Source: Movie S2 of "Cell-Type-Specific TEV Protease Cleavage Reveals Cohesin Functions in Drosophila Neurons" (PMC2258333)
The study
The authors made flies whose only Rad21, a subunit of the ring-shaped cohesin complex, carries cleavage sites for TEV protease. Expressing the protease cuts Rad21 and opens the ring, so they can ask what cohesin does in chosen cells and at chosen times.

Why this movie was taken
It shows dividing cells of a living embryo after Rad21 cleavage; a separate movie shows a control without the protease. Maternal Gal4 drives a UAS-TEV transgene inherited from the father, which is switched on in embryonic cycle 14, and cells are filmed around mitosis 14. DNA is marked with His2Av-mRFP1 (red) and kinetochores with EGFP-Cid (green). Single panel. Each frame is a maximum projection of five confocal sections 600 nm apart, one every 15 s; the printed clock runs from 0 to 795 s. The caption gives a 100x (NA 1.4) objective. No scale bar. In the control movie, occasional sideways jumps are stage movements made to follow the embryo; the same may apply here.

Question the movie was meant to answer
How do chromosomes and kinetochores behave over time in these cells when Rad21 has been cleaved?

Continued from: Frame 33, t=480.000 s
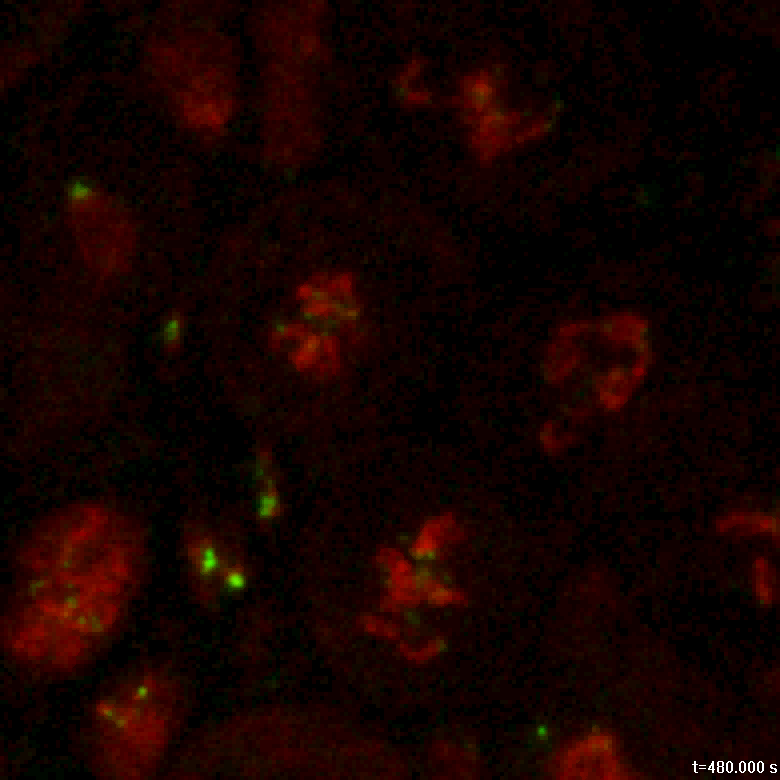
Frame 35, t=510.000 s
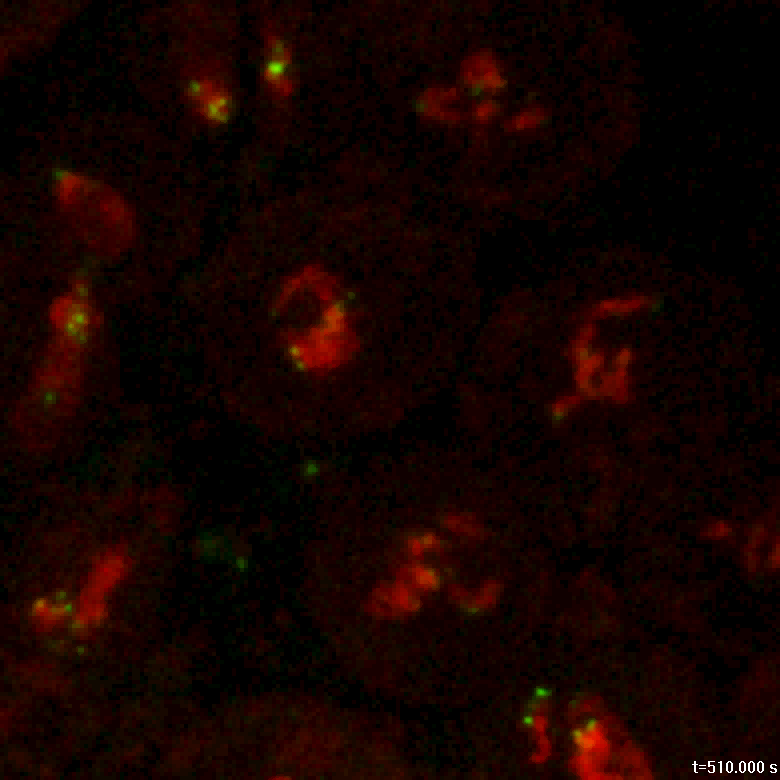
The spindles still carry chromosomes in unequal groups, now with kinetochores leading several of them outward. In the former ring figure, the ring has broken open by 495 s. By 510 s two chromatin arms reach in roughly opposite directions, each with a Cid spot at its tip, as expected if single sisters are drawn toward different poles. In the first cell, the Cid-tipped rod is gone by 495 s. By 510 s a hooked chromosome lies apart, with Cid near its outward bend, though it need not be the same chromosome. The second cell keeps its two lobes until 495 s, then appears as a hollow ring with Cid on opposite flanks.

The changes seen at 510 s in all three cells must be read cautiously: interphase nuclei across the field gain or lose Cid clusters together, so the imaged depth shifted between 495 and 510 s and may have revealed arms that already lay there. The compact bar replacing the large nucleus is therefore not evidence of a metaphase plate. At either depth, the mitotic cells show condensed chromosomes, no plate and no daughter sets, consistent with continued checkpoint delay.

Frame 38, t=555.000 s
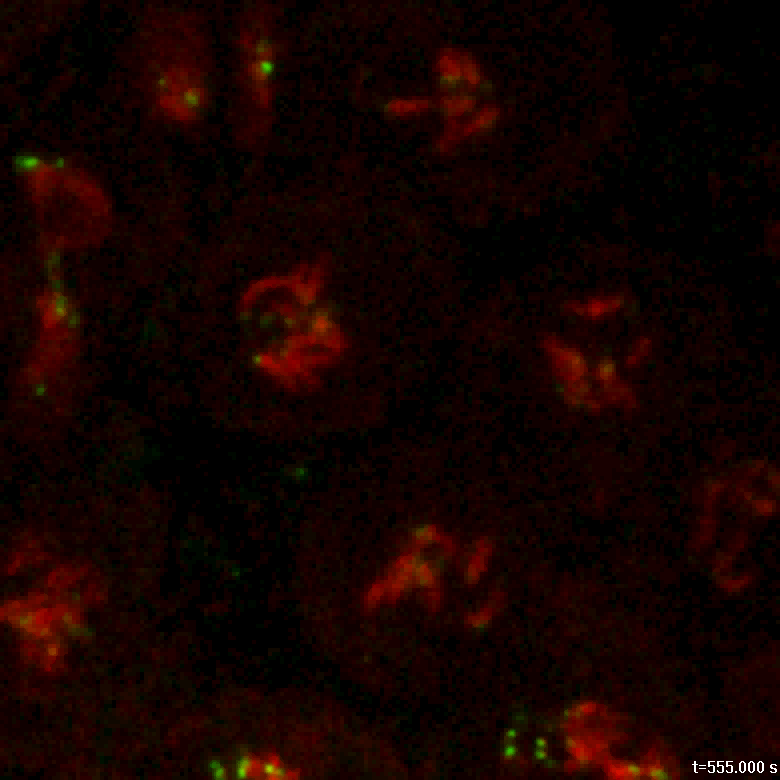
The spindles keep pulling chromosomes apart piecemeal, and the opposed arms in the former ring figure do not mature into anaphase. One arm becomes a separate rod by 525 s while the other is no longer extended. By 540–555 s a small piece also lies apart on another side, with Cid inside the main mass: three unequal groups, not two sister sets. In the first cell, the chromosome seen hooked at 510 s stays apart in every frame, its Cid on the outward side; by 555 s a second rod lies off the same side. One kinetochore is thus probably holding its attachment to one pole, even as others move.

In the second cell, several faint Cid spots now occupy the chromatin-poor core, with curved arms around it. Single kinetochores are probably again moving between poles there.

The compact bar at the large nucleus's position gives way to rods, then a broad tangle of condensed arms with scattered Cid. That confirms a mitotic figure without a plate, though a focus change could have revealed a different cell. Persistent condensation continues to favour checkpoint delay.

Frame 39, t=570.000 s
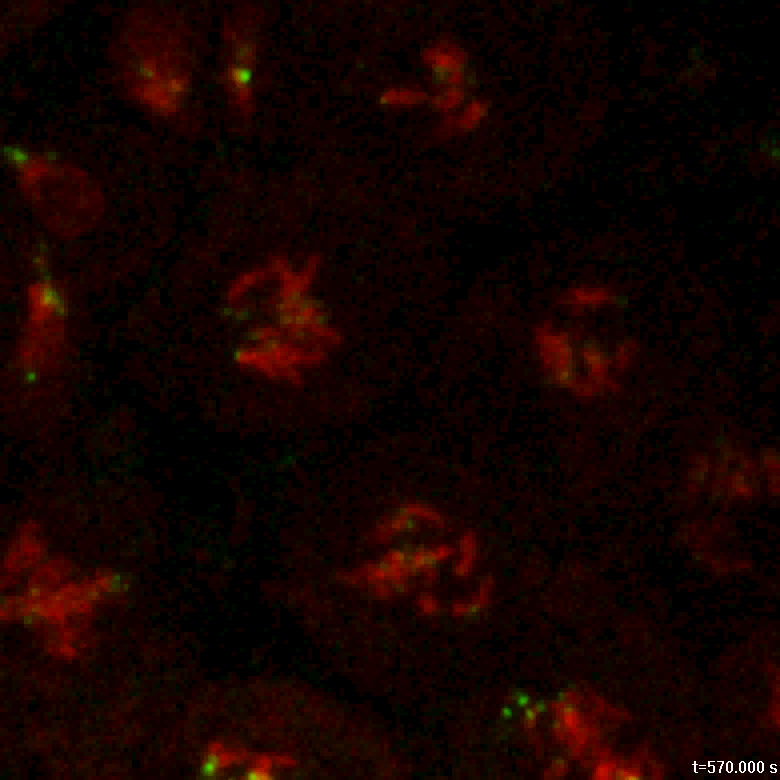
The spindles are still drawing kinetochores to opposite sides without taking whole chromosome sets with them. In the second cell, Cid spots that lay across the chromatin-poor core at 555 s now sit mostly at two flanks: a few at the open side and a larger cluster opposite, while one chromatin mass keeps its Cid-marked tip. Single kinetochores have probably left the midzone for either pole, though 15 s and a thin slab cannot rule out a depth change.

In the recently revealed tangle, one arm now reaches outward with Cid at its tip, the clearest new sign of a centromere leading and chromatin trailing. The first cell's remaining mass loosens into an arc and a bar, both carrying Cid. Its two rods stay apart, the lower still with Cid near its outward end, so this separation has not yet reversed.

The former ring figure remains in unequal pieces. None of these cells has formed a plate or decondensed.

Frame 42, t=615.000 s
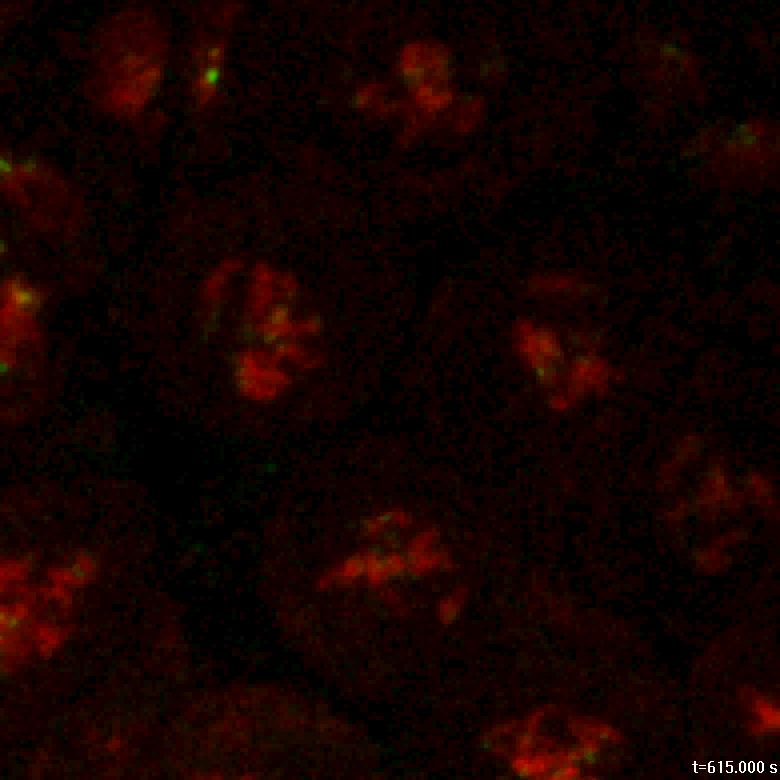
Chromosomes are still leaving and rejoining the main groups, so the spindles have not converted separated sisters into daughter sets. In the first cell, the upper of the two rods rejoins or passes behind the main mass by 600 s, while the lower shortens and stays apart with faint Cid. Most remaining chromatin gathers into a narrow bar with Cid along it. The bar resembles a metaphase plate, but an arc and the outlying rod lie off it, so alignment is incomplete and may be transient or partly due to viewing angle.

In the second cell, a curved arm becomes a separate strand beside the main mass, with faint Cid near its lower end; most Cid remains inside the mass. A single chromatid held toward one side is probable.

A figure at the field edge shows kinetochores ahead of its chromatin at 570–585 s, but that group is gone by 600 s, leaving a chromatin ring. Recapture by the opposite pole could do this, though interphase Cid clusters also shift, implicating depth. No mitotic figure clearly decondenses, so delayed exit remains likely.

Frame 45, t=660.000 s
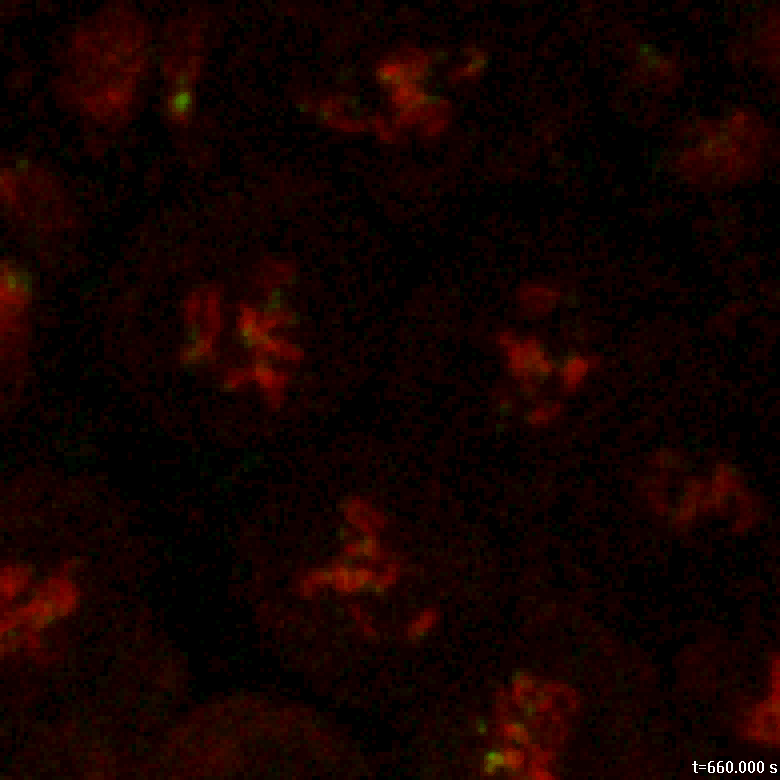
Kinetochores are still being pulled outward singly or in small groups, and the first cell's plate-like bar does not mature into a metaphase plate. By 630 s its chromatin opens into a loop containing Cid. By 660 s part of the bar remains, but a column of arms projects away from it and the Cid-tipped rod still lies apart.

In the second cell, the separated strand is replaced by 660 s with two nearly parallel rods that meet near Cid at one end. Across a clear gap, the main mass fans its arms away from Cid-rich sites. Centromere-led traction on separated chromatids probably explains both shapes, though sister identity is unresolved.

Beside the interphase nucleus with one bright Cid spot, a mitotic cell extends an arm with Cid toward its tip, while a hooked chromosome stands off the opposite side, also with outer Cid. The edge figure regains flanking Cid by 645–660 s; renewed poleward movement or a depth change could explain this. All remain condensed, consistent with checkpoint delay.

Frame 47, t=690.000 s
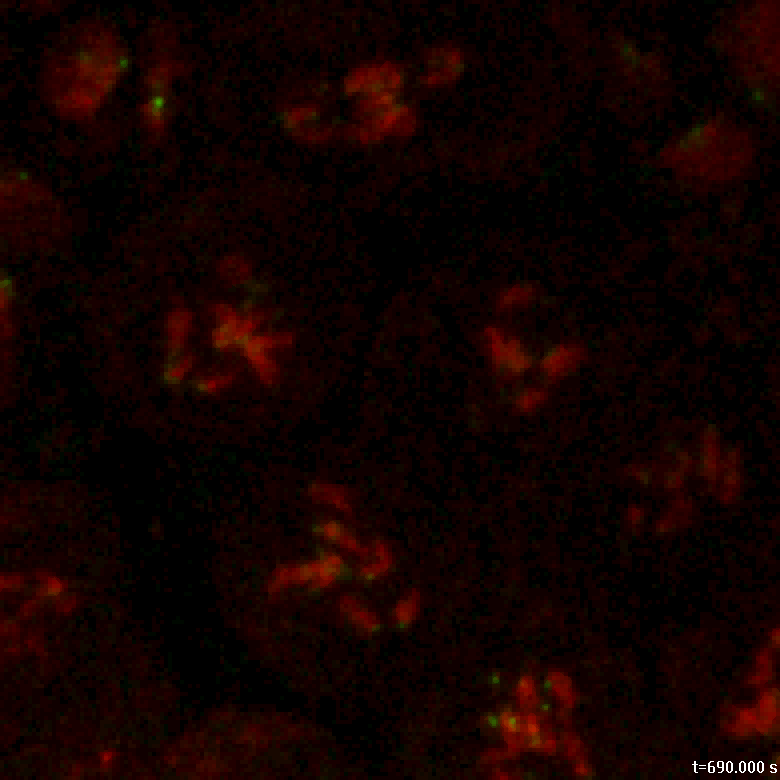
The spindles keep pulling single chromosomes centromere-first toward one side or the other, and one such move can now be followed. In the second cell, a rod still joined to the main mass at 660 s lies between the mass and the outlying rods at 675 s. By 690 s it stands free, with Cid at the end facing the outlying group's Cid-marked end. The chromosome is probably being hauled toward the pole where those kinetochores converge, as expected for a lone chromatid with no sister pulling back.

In the first cell, part of the plate-like bar persists with Cid along it, while arms stand off it on both sides, so a few kinetochores still gather there without holding the whole set. A faint rod sharpens beside the Cid-tipped one, and by 690 s both carry Cid at their outer ends, so two kinetochores probably face the same pole, although some of the sharpening may be depth. In the cell beside the interphase nucleus with one bright Cid spot, the extended arm is now a detached curved chromosome, leaving three unequal groups. No clear decondensation or daughter sets appear, which still fits checkpoint delay.

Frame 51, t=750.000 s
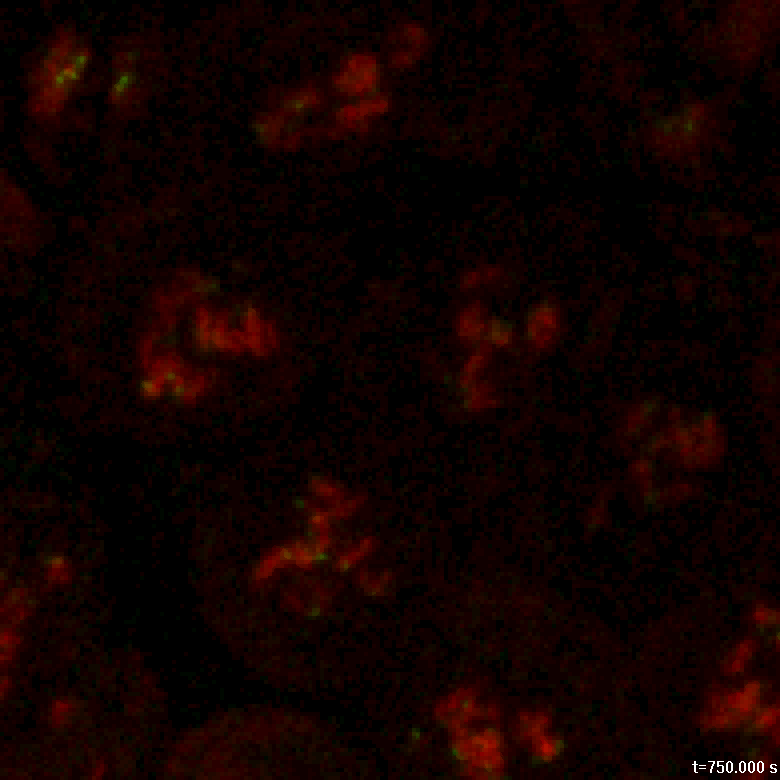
In the second cell, the spindle is gathering more chromosomes at one side, supporting the poleward move described last time. The outlying rods stay near one another through 720 s. By 735 s chromatin converges on their Cid-marked end, and by 750 s it forms an arc with bright Cid at its outer corner, across a gap from a compact mass. This resembles anaphase, but the groups are unequal and the compact mass's Cid is not clearly leading away, so unbalanced capture of single chromatids is likelier.

In the first cell, one of the two outward rods dims after 720 s, but the other keeps its Cid end well out to 750 s, much where a Cid-tipped chromosome has lain since 510 s. If it is the same chromosome, a single kinetochore can stay on one side for about four minutes, so not every attachment is short-lived. Meanwhile a lone bright Cid spot edges away from the bar, and a Cid-tipped arm separates from the mass after 720 s. At the lower field edge, a clump with outer Cid splits from its neighbours between 735 and 750 s, as a lone Cid spot lies off the opposite side.

Interphase Cid patterns also shift, so depth contributes. After nearly 12 minutes the first cell remains condensed, still favouring checkpoint delay.

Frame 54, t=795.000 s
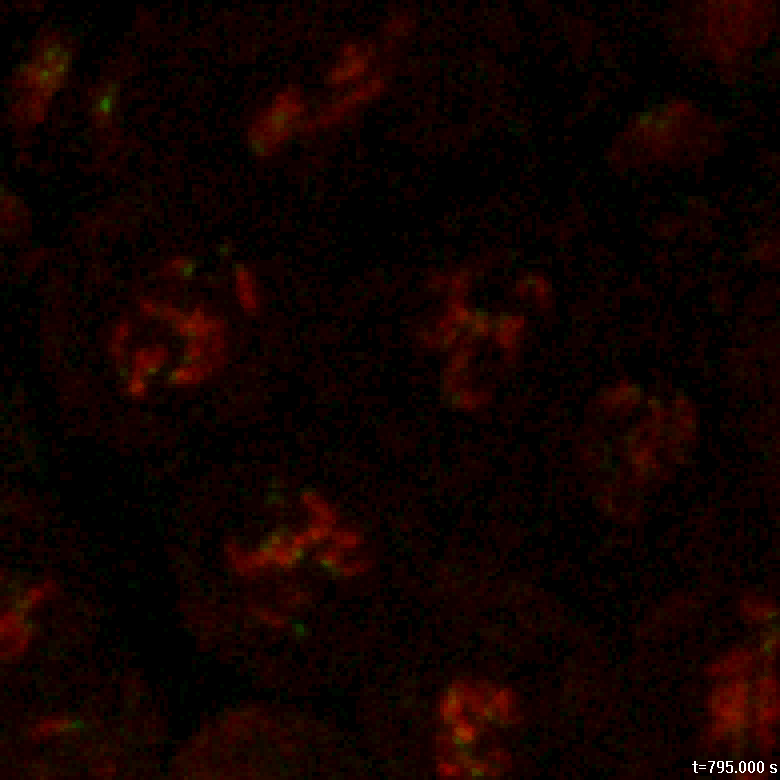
The second cell's anaphase-like gap does not widen into two sets. The compact mass opens into curved arms by 765 s and separate rods by 780 s. The Cid-led chromosomes gathered at one side stay there, but by 795 s arms bridge back from them and encircle a chromatin-poor centre with Cid on its inner edges, while one rod stands off alone on the opposite side with Cid at its outer end. Single kinetochores are probably still pulled to either pole independently.

In the first cell, the Cid-tipped rod that had stayed out for so long comes back to the main chromatin between 765 and 795 s, leaving a crooked bar with Cid along it, so even a lasting attachment is eventually lost or overcome. One bright Cid spot stays well beyond the bar for 45 s, edging outward with little visible chromatin, while fainter Cid lies off the opposite side. A kinetochore held near each pole fits, though its arms may lie out of focus. At the lower field edge, the detached clump rejoins its neighbours by 765–780 s.

The movie ends with chromosomes condensed, unaligned and unsegregated, after about 12.5 minutes in view for the first central cell and 11.5 for the second. Losing cohesin thus leaves sisters moving independently without completing anaphase; a checkpoint delay is probable but not directly shown.

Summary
Cohesin normally ties sister chromatids together, so that opposed pulls on sister kinetochores create tension and hold chromosomes on a metaphase plate. With Rad21 cleaved, single sisters should be pulled to either pole with nothing pulling back. Most mitotic cells here fit that. At 0 s chromosomes are condensed but scattered. By 45–90 s one central cell, and by 150 s another, hold kinetochores in two opposed groups with chromatin between. From 195 s these groups become unequal and exchange members: Cid-led chromosomes go poleward, then rejoin the mass or meet others mid-spindle (255, 315–360, 450–510 s). In the first cell a plate-like bar forms at 600–615 s and part of it lasts to the end, but it never gathers the whole set. In the second an anaphase-like gap at 750 s does not widen, and arms bridge it by 795 s. The first cell stays condensed for about 12.5 minutes in view and the second for about 11.5, without making daughter sets. Unattached or tensionless kinetochores probably keep the checkpoint active. Interphase nuclei nearby stay diffuse, with Cid in clusters.

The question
The movie answers this partly, and fairly well for the overall behaviour. After Rad21 cleavage, chromosomes fail to hold a full plate, and kinetochores move outward singly or in small groups, often with arms trailing (315, 480, 690 s). Many moves reverse, so kinetochores appear to shuttle between spindle ends and midzone (195–255, 555–570, 765–795 s). Not all are brief: in the first cell a Cid-tipped chromosome, probably the same one, stays off one side from 510 to 750 s before returning. No whole-set anaphase is seen. In the control movie, by contrast, a cell gathers its kinetochores into a plate and reaches anaphase about 3.5 minutes after showing scattered condensed chromosomes, and its two sets part within about 30 s. A later paper reports that this cleavage gives fully penetrant premature sister separation in the first mitosis after protease expression (PMC4125089). The movie itself does not show the moment cohesion was lost, whether each rod is one chromatid, or which microtubules hold it, since spindles are unlabelled. The thin imaged slab and focus shifts (notably 495–510 s) make individual tracks uncertain, and Cid and chromatin are recorded brighter everywhere from 390 and 450 s respectively, so brightness cannot be compared across those times.

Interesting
First, chromatin repeatedly surrounds a chromatin-poor core containing kinetochores (255, 405, 450, 555, 795 s), and the partial bar keeps Cid along it. The spindle may push arms outward while holding centromeres inside, even without paired sisters; in mammalian cells, bi-orientation is not required for chromosomes to congress (PMC5372006). The arrangement is clear; the cause is a guess. Labelled tubulin and loss of the chromokinesin Nod would test it.

Second, chromosomes remain condensed for more than 11 minutes while kinetochores keep moving, far longer than the control cell took to reach anaphase. Repeated loss of attachment, possibly Aurora B correcting tensionless kinetochores, could renew the checkpoint signal; in budding yeast, loss of cohesion would re-engage the checkpoint if anaphase did not prevent it (PMC2964898). The arrest is not permanent, because a companion movie of the same kind is described as showing cells adapting and leaving it. I am confident of the persistence, less of the cause. Imaging Mad2 or BubR1 with cyclin B, removing Mad2, and inhibiting Aurora B would separate these steps.

Third, interphase nuclei keep Cid clustered, often at one nuclear edge (0, 195, 450 s), as they also do in the control movie. Centromere clustering may not need intact cohesin. Confidence is low, because cleavage in these nuclei was not measured and depth varies. Measuring Rad21 cleavage per cell and counting clusters in full 3D stacks would test it.

